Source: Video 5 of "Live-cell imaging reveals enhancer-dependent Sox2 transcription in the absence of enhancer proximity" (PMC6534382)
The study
The authors tag the Sox2 promoter region and its distal enhancer, the Sox2 Control Region (SCR), on one allele of 129/Cast hybrid mouse embryonic stem cells, and film their 3D positions together with Sox2 transcription.

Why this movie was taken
It shows one Sox2 locus in the Sox2-MS2 reporter line. Left panel: the tag 8 kb from the Sox2 start site (cuO array, CymR-Halo with JF646 dye) and the tag about 5 kb beyond the SCR (tetO array, TetR-GFP). Labels in the frames give Sox2 magenta and SCR green; the caption gives the opposite colours, but the labels fit the fluorophores. Right panel: MS2 coat protein with tagRFP-T (yellow); it binds hairpins in the Sox2 RNA, so a compact spot at the gene reports nascent transcription, over diffuse nuclear background. Frames are maximum projections of confocal z-stacks, so depth separation is not visible. Stacks are probably 20 s apart; no clock is printed. Scale bar 1 µm.

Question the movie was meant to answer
How does the distance between the Sox2 and SCR tags relate in time to the MS2 signal at the gene?

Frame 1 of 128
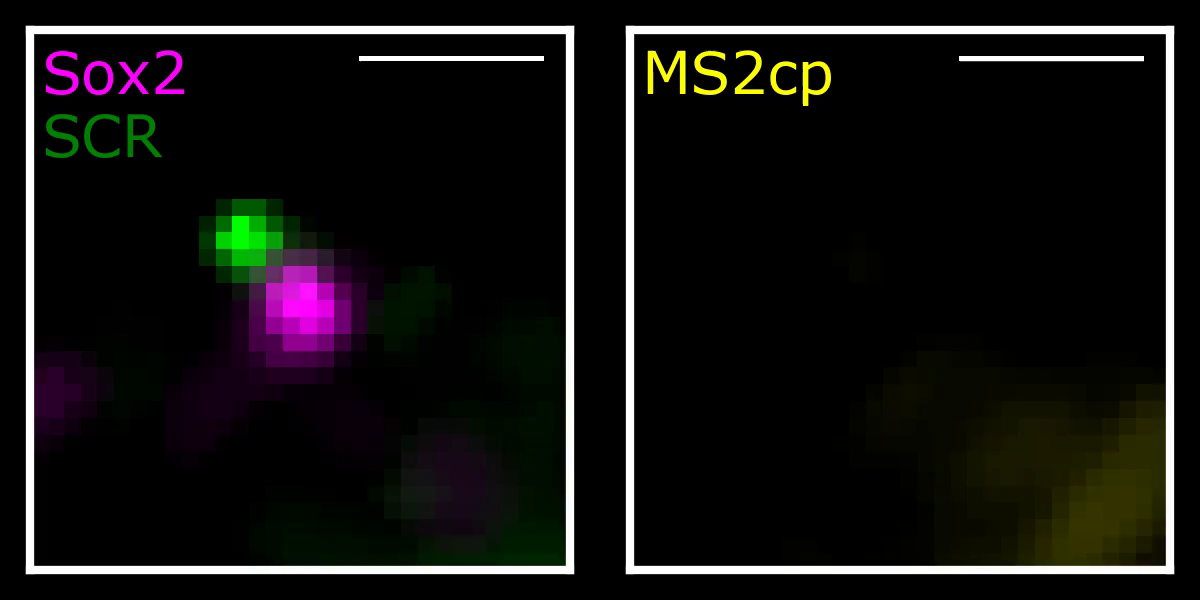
Sox2 encodes a transcription factor that keeps embryonic stem cells pluripotent, and in these cells its expression depends largely on the SCR, an enhancer cluster roughly 100 kb downstream on the same chromosome. Other work shows that the SCR binds pluripotency factors and that deleting it sharply lowers Sox2 output, but how it passes its activity to the promoter is less clear. Stable looping, brief contact and action across a gap predict different relations between distance and transcription. Here CymR and TetR mark DNA near the two elements on one allele, while coat protein gathers on hairpins in new Sox2 RNA, so the movie can test whether the tags draw together before or during a transcriptional burst.

At the start, the allele holds its two ends apart and shows no detectable transcription. The Sox2 and SCR tags form separate foci whose centres lie about 0.5 µm apart in projection, a minimum because depth is collapsed. Coat protein forms no clear spot at the gene; its only obvious signal is a diffuse haze away from the locus, probably unbound protein in the nucleus. The promoter is probably between bursts, although a few nascent transcripts could go undetected. One frame cannot link this silence to the separation.

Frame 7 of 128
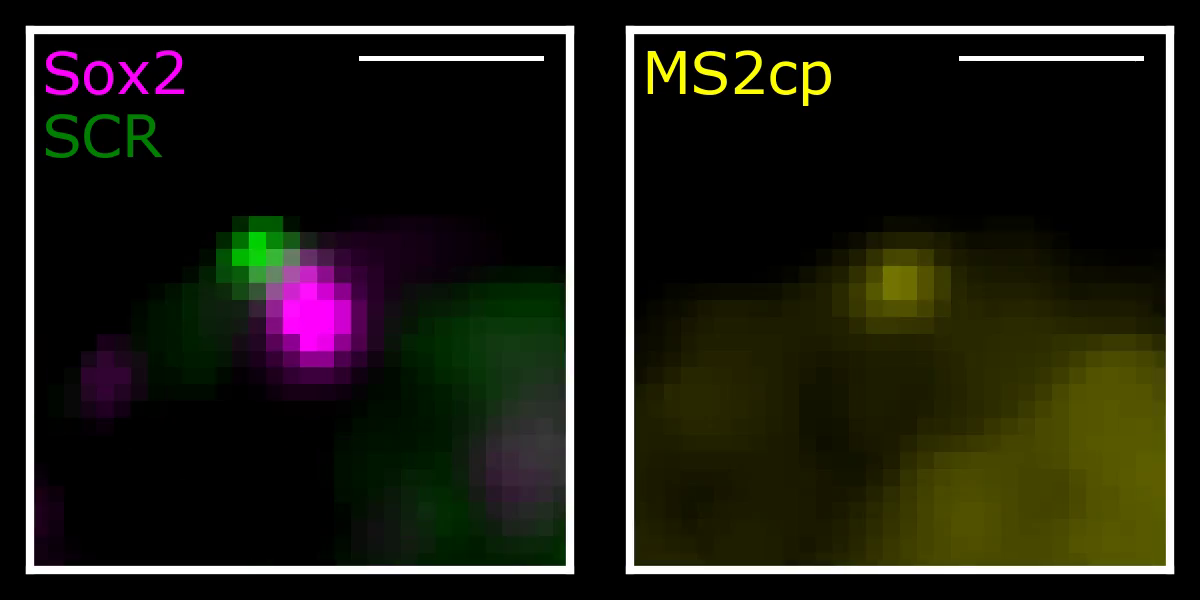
The Sox2 promoter appears to have entered a burst, with several polymerases now probably carrying hairpin-bearing RNA. Over three stack intervals, about 90 s if stacks are 30 s apart as the clocks of the same paper's other coat-protein movies indicate, coat protein gathers from a barely visible speck into a compact spot beside the Sox2 tag, on its SCR-facing side. That speck was already hinted at in the first frame, so the allele may not have been fully silent then. Diffuse coat protein and TetR haze also rise, perhaps because more of the nucleus enters the projection, so the brightening is not a pure measure of RNA. But the spot stands above its surroundings, and the DNA tags do not brighten in parallel.

The two ends barely approach: their projected separation falls from about 0.5 to 0.45 µm, within likely chromatin jiggling and localization error. Because projection can only shorten distance, the tags are not tightly juxtaposed at this burst's sampled moments. This weakens the need for sustained close contact, though contact between samples or before filming remains possible.

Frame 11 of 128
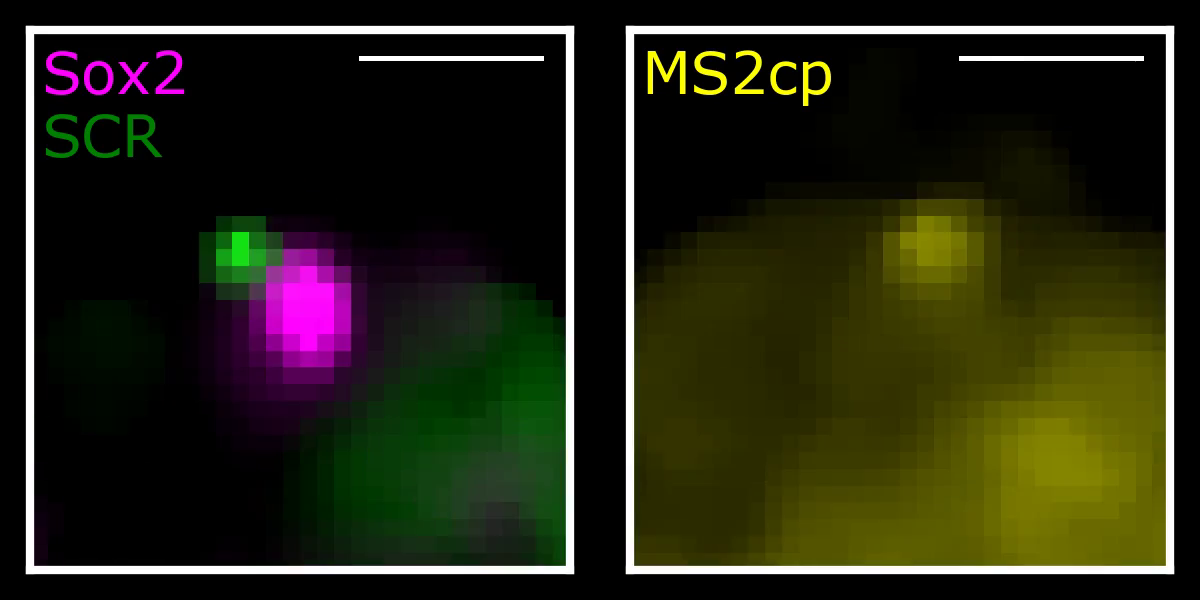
The Sox2 allele stays active through two more stacks, roughly another minute, so the burst now spans several samples. Coat protein remains in a compact spot near the gene, but the surrounding nuclear haze rises with it, so the slight brightening does not show more nascent RNA. Polymerases are probably still carrying hairpin-bearing transcripts, although RNA lingering at the gene before release would look the same.

The SCR and Sox2 tags keep their projected separation of just under 0.5 µm, while the axis between them swings back and forth as chromatin probably jiggles. Sustained transcription therefore occurs without the tags visibly converging. The RNA spot shifts from about 0.2 to 0.4 µm from the Sox2 tag and no longer lies between the tags, so its earlier SCR-facing position should not be read as the gene reaching toward its enhancer. Flexible chromatin and RNA could allow this shift, but locus motion between channel exposures could also contribute.

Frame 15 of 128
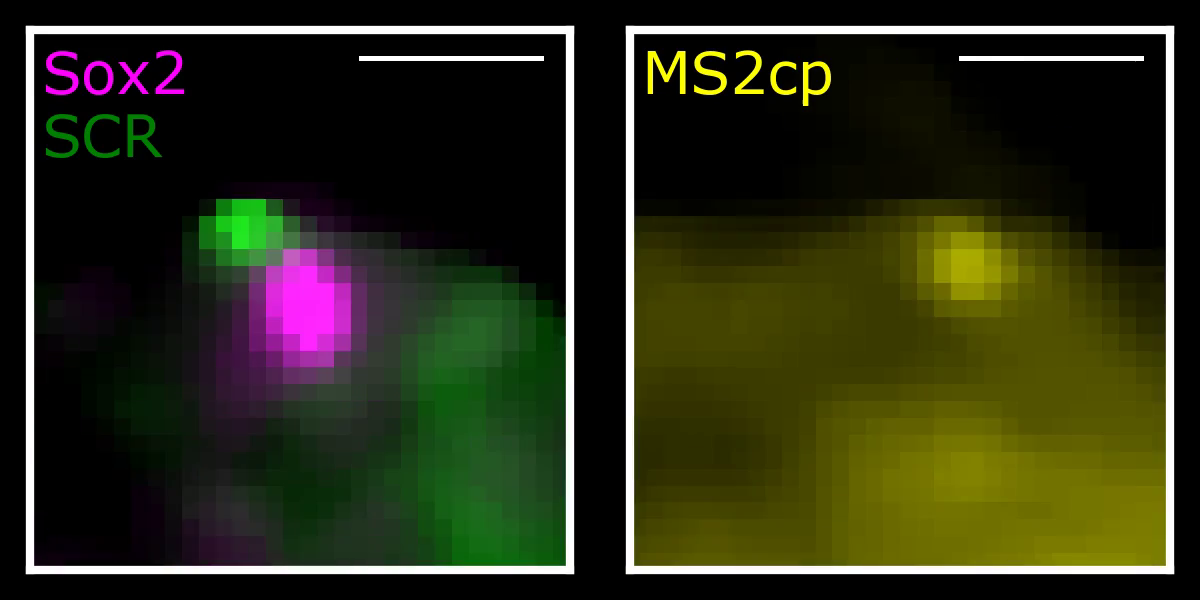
The Sox2 allele keeps transcribing, or at least holding new RNA, through two further stacks, about another minute. The coat-protein spot dips slightly and then ends at its clearest so far. Polymerases may have reloaded onto the gene after a brief lull, but the step is small and the nuclear haze rises too, so persistence of the burst is the safer reading.

The SCR tag does not approach: its projected distance from the Sox2 tag stays between about 0.43 and 0.52 µm, a change near localization error. The RNA spot stays about 0.35 to 0.4 µm from the Sox2 tag but now sits roughly 0.7 µm from the SCR tag, up from about 0.5. RNA signal therefore persists without visible tag convergence, further weakening a need for continuous close contact. Because RNA can outlast the signal that triggered it, an earlier contact remains possible.

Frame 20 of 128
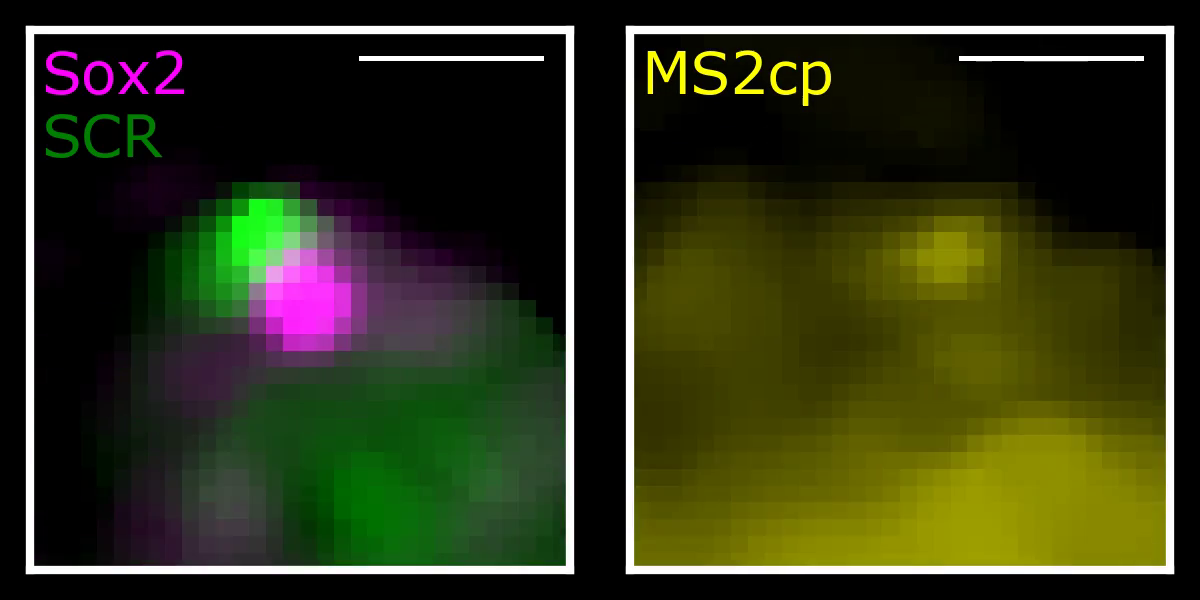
The Sox2 allele still holds nascent RNA, but probably less of it. The coat-protein spot keeps its strength at first, then ends dimmer and less distinct, while the deeper nuclear haze brightens. Fewer polymerases may now be loading, or finished transcripts may be leaving. The dip is modest, and coat-protein focus could contribute, so it does not yet mark the burst's end.

The SCR and Sox2 tags come closer, from about 0.5 to just over 0.4 µm, and their edges overlap more, partly because the SCR focus is brighter and broader. This separation matches earlier values, so it is probably chromatin jiggling rather than a new contact; transcription signal does not rise with it. The RNA spot wanders to about 0.6 µm from the Sox2 tag and returns to about 0.35 µm, more movement than a fixed assembly would show, though locus motion between exposures may contribute.

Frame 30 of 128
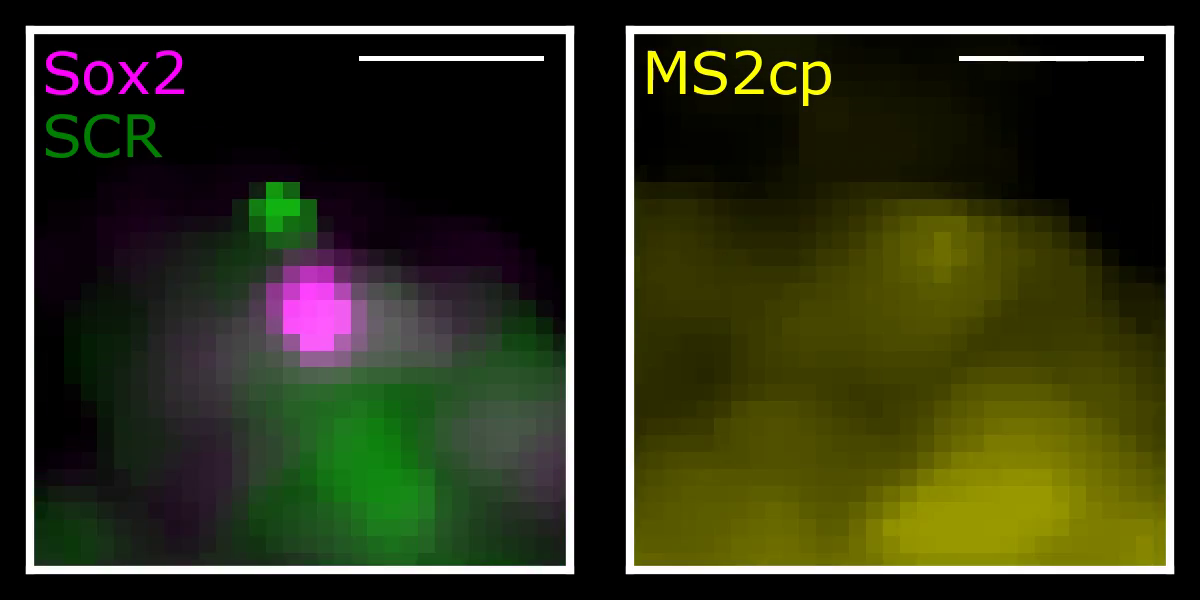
The Sox2 allele appears to be winding down its burst. Coat protein at the gene first spreads into a dimmer, elongated patch, then sinks into the local haze, and only a faint speck remains about 0.4 µm from the Sox2 tag. Coat protein stays plentiful deeper in the nucleus, so exhausted supply is an unlikely cause. More probably, fewer polymerases are starting while finished transcripts leave, although defocus could contribute and a few nascent RNAs may remain.

The SCR and Sox2 tags stay near 0.45 to 0.5 µm apart while the RNA signal first fades, then separate to about 0.6 µm and hold there to the end of the interval. Transcription therefore starts declining before the ends visibly part, which argues against separation as its trigger. Because RNA can outlast initiation, the promoter probably slowed earlier still. The widening is modest: chromatin motion, or the tag axis turning into the image plane, could produce it.

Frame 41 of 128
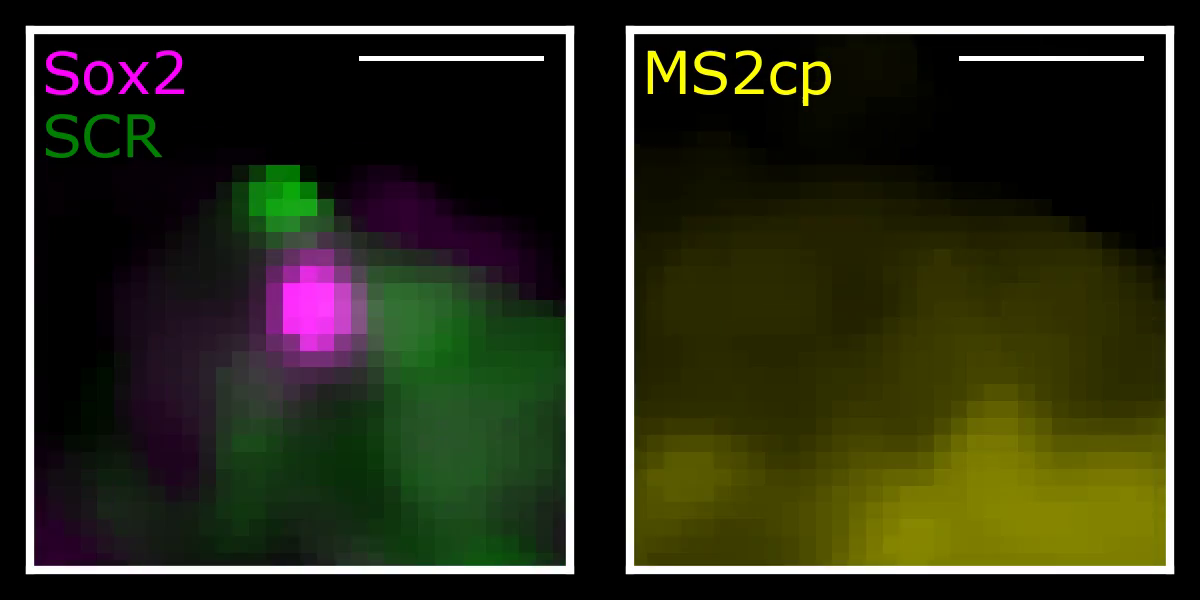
The Sox2 allele has probably finished its burst and dropped below detectable transcription. The last coat-protein speck near the gene fades early in the interval, and no distinct spot returns there. The Sox2 tag stays bright, so the locus has not left the imaged volume, and unbound coat protein remains plentiful deeper in the nucleus. Most likely the promoter stopped loading polymerases and the remaining transcripts were released. A few nascent RNAs could still go unseen. A weak coat-protein patch appears briefly about 0.8 to 0.9 µm from the Sox2 tag; that is probably too far to be nascent RNA at this gene, so it may be background or, more speculatively, released RNA.

With RNA signal lost, the SCR tag comes back to about 0.5 µm from the Sox2 tag, then returns to about 0.6 µm. The first value matches separations seen during the burst, so the same projected spacing accompanies both active and silent states. The earlier widening was therefore probably ordinary chromatin motion rather than a lasting disengagement.

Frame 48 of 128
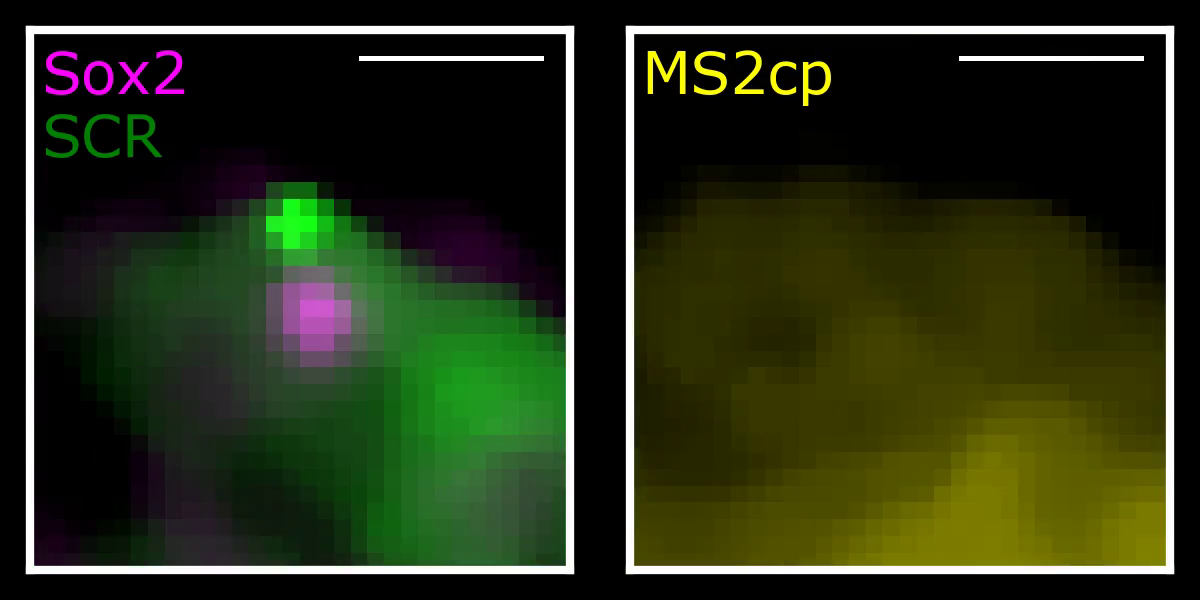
The Sox2 allele stays below detectable transcription, so the promoter is probably resting in a pause between bursts. Coat protein makes only a weak, broad patch about 0.25 µm from the Sox2 tag at the end. It barely exceeds the uneven nuclear haze, so it could be a few nascent transcripts or just unbound coat protein, and does not yet mark a new burst.

The SCR tag holds near 0.6 µm from the Sox2 tag, then ends at about 0.53 µm, a change too small to separate from chromatin motion and localization error. The inactive allele thus remains only slightly more extended, in projection, than it was during much of the burst.

The Sox2 tag dims while the SCR tag and diffuse TetR brighten. Since the tags report DNA position, this says nothing about promoter or enhancer activity; a focal shift or dye bleaching probably contributes. It does weaken the case for full silence, because a dimmer locus could also hide weak nascent RNA.

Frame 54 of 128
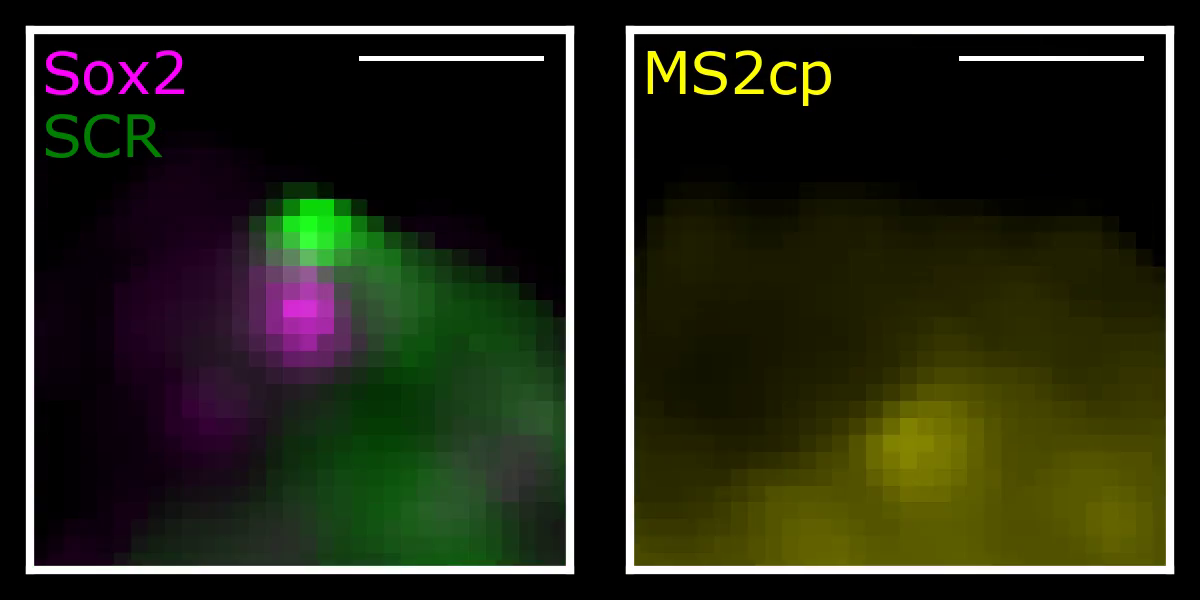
The Sox2 allele may be starting a second burst, but the evidence is not yet secure. Coat protein stays diffuse for most of the interval, with only the faint patch near the gene persisting, then a compact spot appears at the end. Since the deeper nuclear haze has not brightened with it, a general rise in coat protein is an unlikely cause; several new transcripts held together are more plausible. However, the spot lies about 0.7 µm from the Sox2 tag, on the side away from the SCR, farther than nearly all of the first burst's signal. Motion between channel exposures could separate them, but released RNA or a coat-protein cluster elsewhere is also possible. Persistence alongside the gene would favour nascent RNA.

The SCR tag stays about 0.45 to 0.5 µm from the Sox2 tag throughout, moving only slightly closer within likely localization error. If this is a burst, no clear sampled convergence precedes it, and the same spacing accompanied the silent allele.

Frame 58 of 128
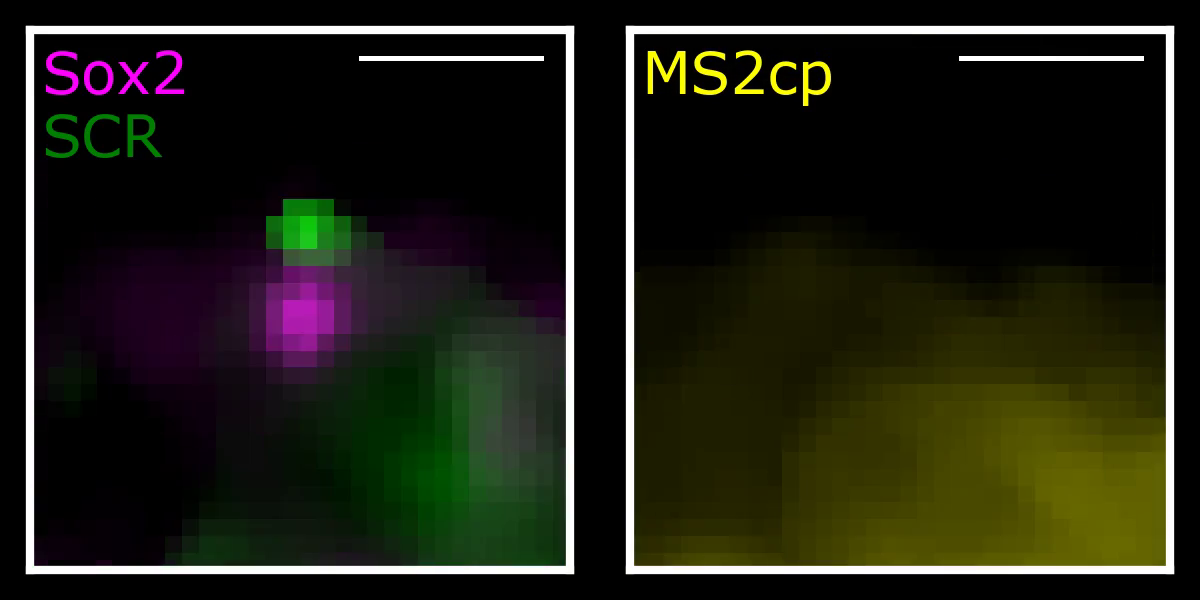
The Sox2 allele probably did not start a second burst; it more likely remains below detectable transcription. The coat-protein spot does not settle at the gene: over one stack it shifts from about 0.7 to 0.95 µm from the Sox2 tag, and by the next it is gone into the haze. Nascent RNA should stay tethered to its template through polymerase, so released RNA or a transient coat-protein cluster fits better. This weakens my suggestion of a new burst, although a brief one with displacement between channel exposures is not excluded. Coat protein remains plentiful deeper in the nucleus, so its supply probably does not explain the loss.

The SCR tag stays about 0.45 µm from the Sox2 tag as the spot moves off and vanishes, so no change in separation accompanies the loss. This spacing also occurred during the first burst, so proximity at this scale does not guarantee detectable transcription. The dimmer SCR focus and receding TetR haze probably reflect nuclear movement or focus, not a loss of enhancer activity.

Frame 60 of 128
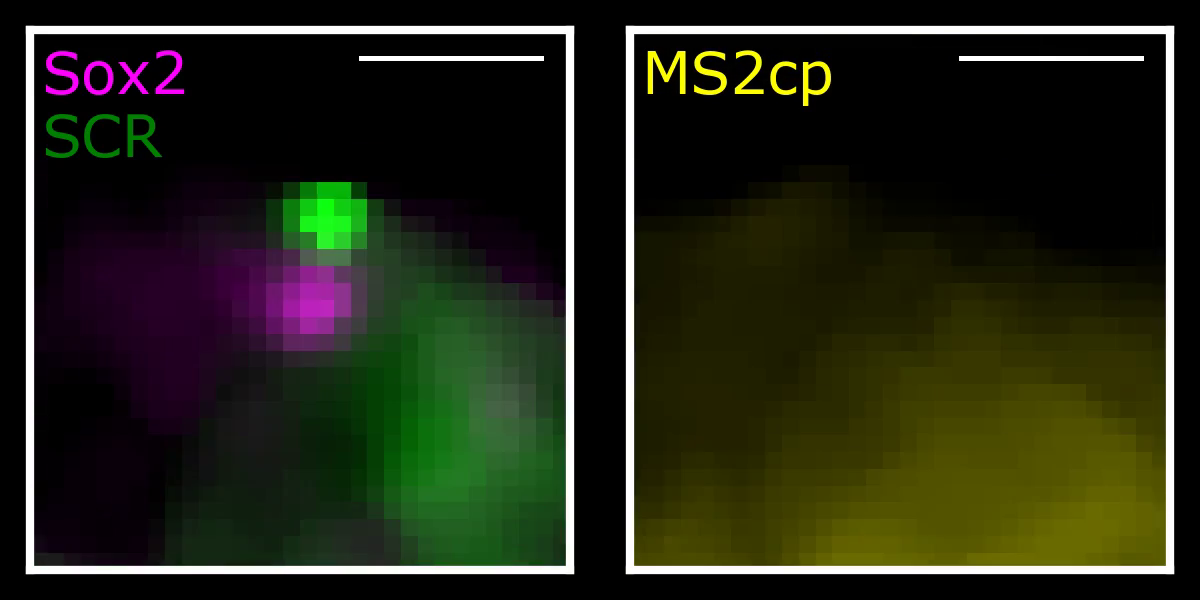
The Sox2 allele remains below detectable transcription, with coat protein forming only smooth haze around the gene and no compact spot. The absence of any returning spot near the Sox2 tag gives no support for a second burst, though one new stack is a short test and a few nascent RNAs could still go unseen.

The SCR tag keeps its separation from the Sox2 tag, near 0.46 µm, so the two ends neither approach nor part. Because the view follows the Sox2 tag, drift of the whole locus through the nucleus cannot be read here; only the SCR tag's movement relative to the gene is meaningful, and it is within localization error. The SCR focus brightens again alongside diffuse TetR, while the Sox2 tag changes little, which supports the earlier reading that its dimming came from focus or nuclear movement rather than lost enhancer activity. The silent allele thus still holds a spacing also seen during the first burst.

